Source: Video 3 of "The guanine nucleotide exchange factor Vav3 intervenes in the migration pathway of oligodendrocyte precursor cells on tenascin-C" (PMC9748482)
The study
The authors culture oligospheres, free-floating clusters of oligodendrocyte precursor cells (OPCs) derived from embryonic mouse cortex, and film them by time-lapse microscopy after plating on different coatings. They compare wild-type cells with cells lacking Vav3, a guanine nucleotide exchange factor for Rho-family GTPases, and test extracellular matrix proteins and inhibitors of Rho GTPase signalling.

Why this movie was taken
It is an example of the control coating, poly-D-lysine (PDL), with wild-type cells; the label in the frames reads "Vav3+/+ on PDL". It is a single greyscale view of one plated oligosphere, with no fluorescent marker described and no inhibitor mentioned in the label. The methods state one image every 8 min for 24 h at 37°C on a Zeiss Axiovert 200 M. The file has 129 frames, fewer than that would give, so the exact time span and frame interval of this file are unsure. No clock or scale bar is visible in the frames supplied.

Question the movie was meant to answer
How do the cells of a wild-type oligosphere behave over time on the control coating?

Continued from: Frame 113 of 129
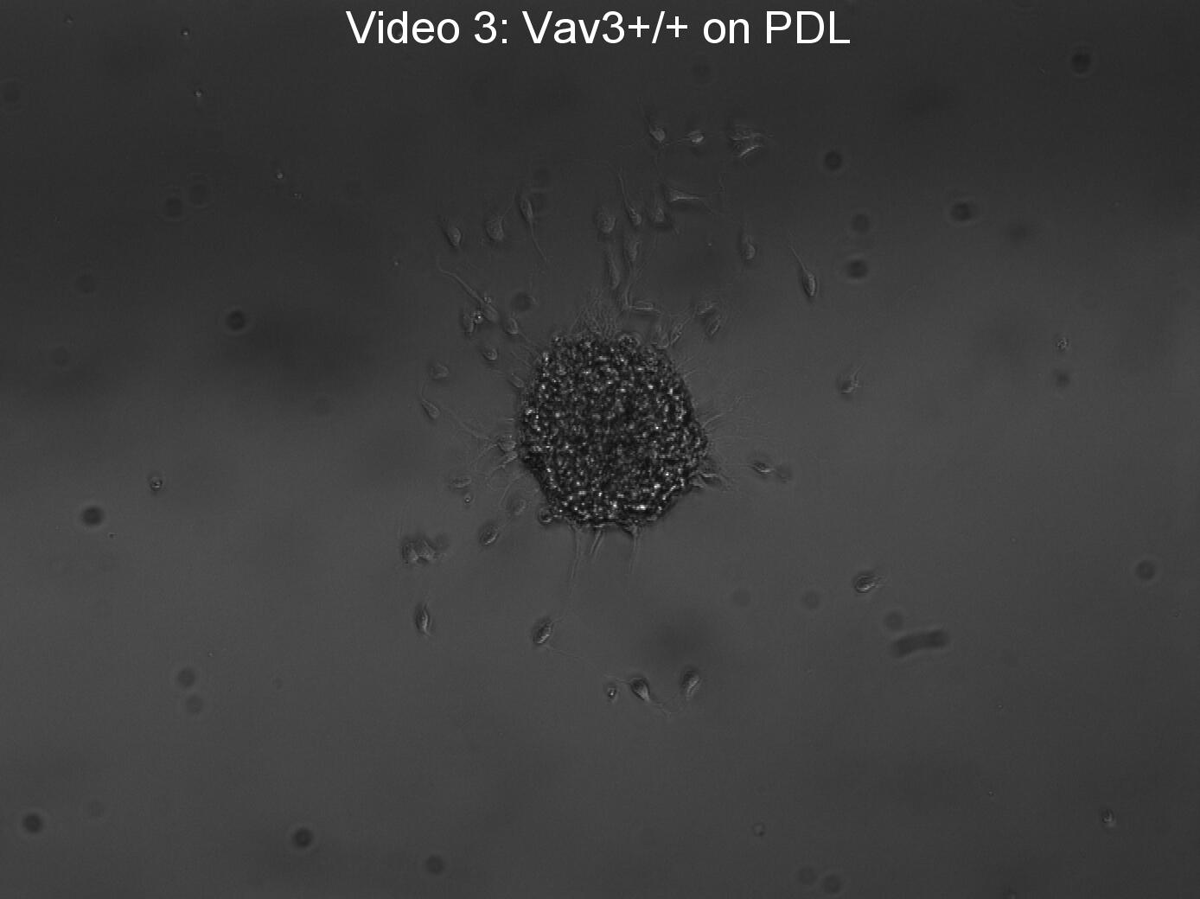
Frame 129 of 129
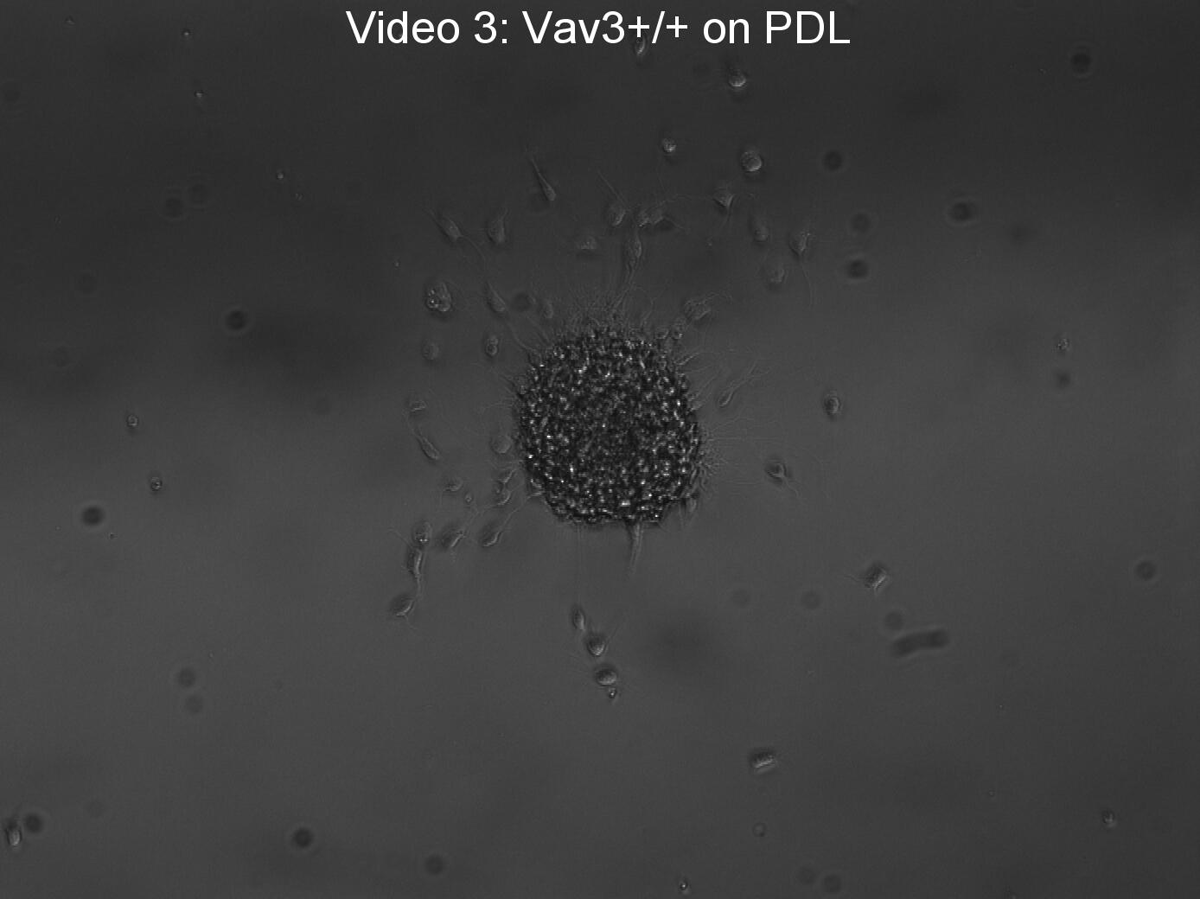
The OPCs end the movie with short chains of cells alongside continued single-cell dispersal. A long process from the lower rim comes to reach the nearest lower cell. A spindle-shaped body then enters it at the rim and slides outward as a swelling, leaving only a fine thread behind, and reaches that cell within about six frames. The process is therefore probably the emerging cell's own leading process, anchored on or beside its neighbour, rather than a track laid by another cell. A cell farther out, also linked to this neighbour by a process, turns back and joins them, forming a row of three, while its former neighbour continues outward alone. Cells on the lower flank link into an elongated strand that partly loosens again, so contact probably steers some OPCs without trapping them.

At the top, the front advances again as two cells move outward, though another stays rounded and still, and a second rounds up at the very end; whether they are dividing, dying or pausing cannot be told. On the formerly stalled flank, another spindle emerges, so release there is continuing.

About forty OPCs lie outside, roughly as before, and the core remains round and about the same width. Wild-type cells on PDL thus extend processes, detach and migrate intermittently without the sphere collapsing; whether Vav3 or a matrix coating alters this requires the comparison movies.

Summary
An oligosphere holds together by cell-cell adhesion, while its edge OPCs gain traction by extending processes onto the PDL. Times are frame numbers: 129 frames would span about 17 h at the stated 8 min interval. A companion movie of 181 frames would fit the stated 24 h exactly, but this file's interval is not confirmed. At frame 1 the sphere was compact with no visible outgrowth. The first clear processes appeared around frames 11–12, and cell bodies began to emerge behind such processes around frame 25, leaving four cells free by frame 33. About a dozen were outside by frame 49, twenty by 65, thirty-five by 81 and forty by 97, after which the count roughly levelled off. Outside cells alternated between elongating and rounding, turned, sometimes reversed, and late in the movie formed short rows. At least two cells that had pulled clear went back to the rim, around frames 71–78 and 97–113. The core stayed round and cohesive. Its diameter grew by roughly a tenth and its projected area by about a quarter, mostly before the focus change at frame 104, so cells peeled from its edge without the sphere collapsing, though slight flattening or growth is possible. Actin protrusion followed by actomyosin contraction probably drives each exit, but neither was imaged.

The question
On PDL, wild-type oligosphere cells first extend processes, then leave mostly one at a time, and disperse intermittently while the core persists. Frames 1–17 show the delay and process extension, 25–33 the first exits, 49–97 the accelerating release, and 97–129 the dispersal, reversals and row formation. The movie answers the descriptive question clearly for this sphere. It answers it only partly for wild-type cells in general, because it shows a single sphere, has no scale or clock, and carries no marker to confirm cell identity. Some isolated distant bodies may have settled from the medium, so counts are approximate. It cannot show what Vav3 or matrix proteins contribute. In the study's wild-type movie on laminin-1, cells already surround the spheres at the first frame and far more are outside by frame 129, but starting state and sphere number differ. In other work, mouse OPC aggregates also release migrating cells on PDL, which can collect proteins from the medium (PMC4736119), so the coating need not be free of integrin ligands.

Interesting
First, one side flank kept long processes from about frame 17 but released cells from among them only around frames 90–113, each along its own process. Exit may need traction to exceed local cohesion. The delay is certain, its cause is a guess. Live actin and cadherin reporters, with traction-force imaging and myosin inhibition, would test this.

Second, OPCs sometimes lined up, in the upper-flank row at frame 97 and the lower row of three at frame 129. In the latter, a body entered a process at the rim and slid along it to the outer cell, so that process was probably its own. Contact with a neighbour, or deposited matrix, may still have aimed it. Confidence is moderate for lining up, low for mechanism. Sparse membrane labelling, laser-cutting processes and staining for secreted matrix would separate these.

Third, the number outside levelled near forty after frame 97 although one flank was still releasing cells. Releasable edge cells may run low, or returns to the sphere, one of which is seen in this period, may balance exits. Confidence is low, since focus changed and crowded or rim cells are hard to count. Nuclear tracking in a wider field with a death marker would test it.

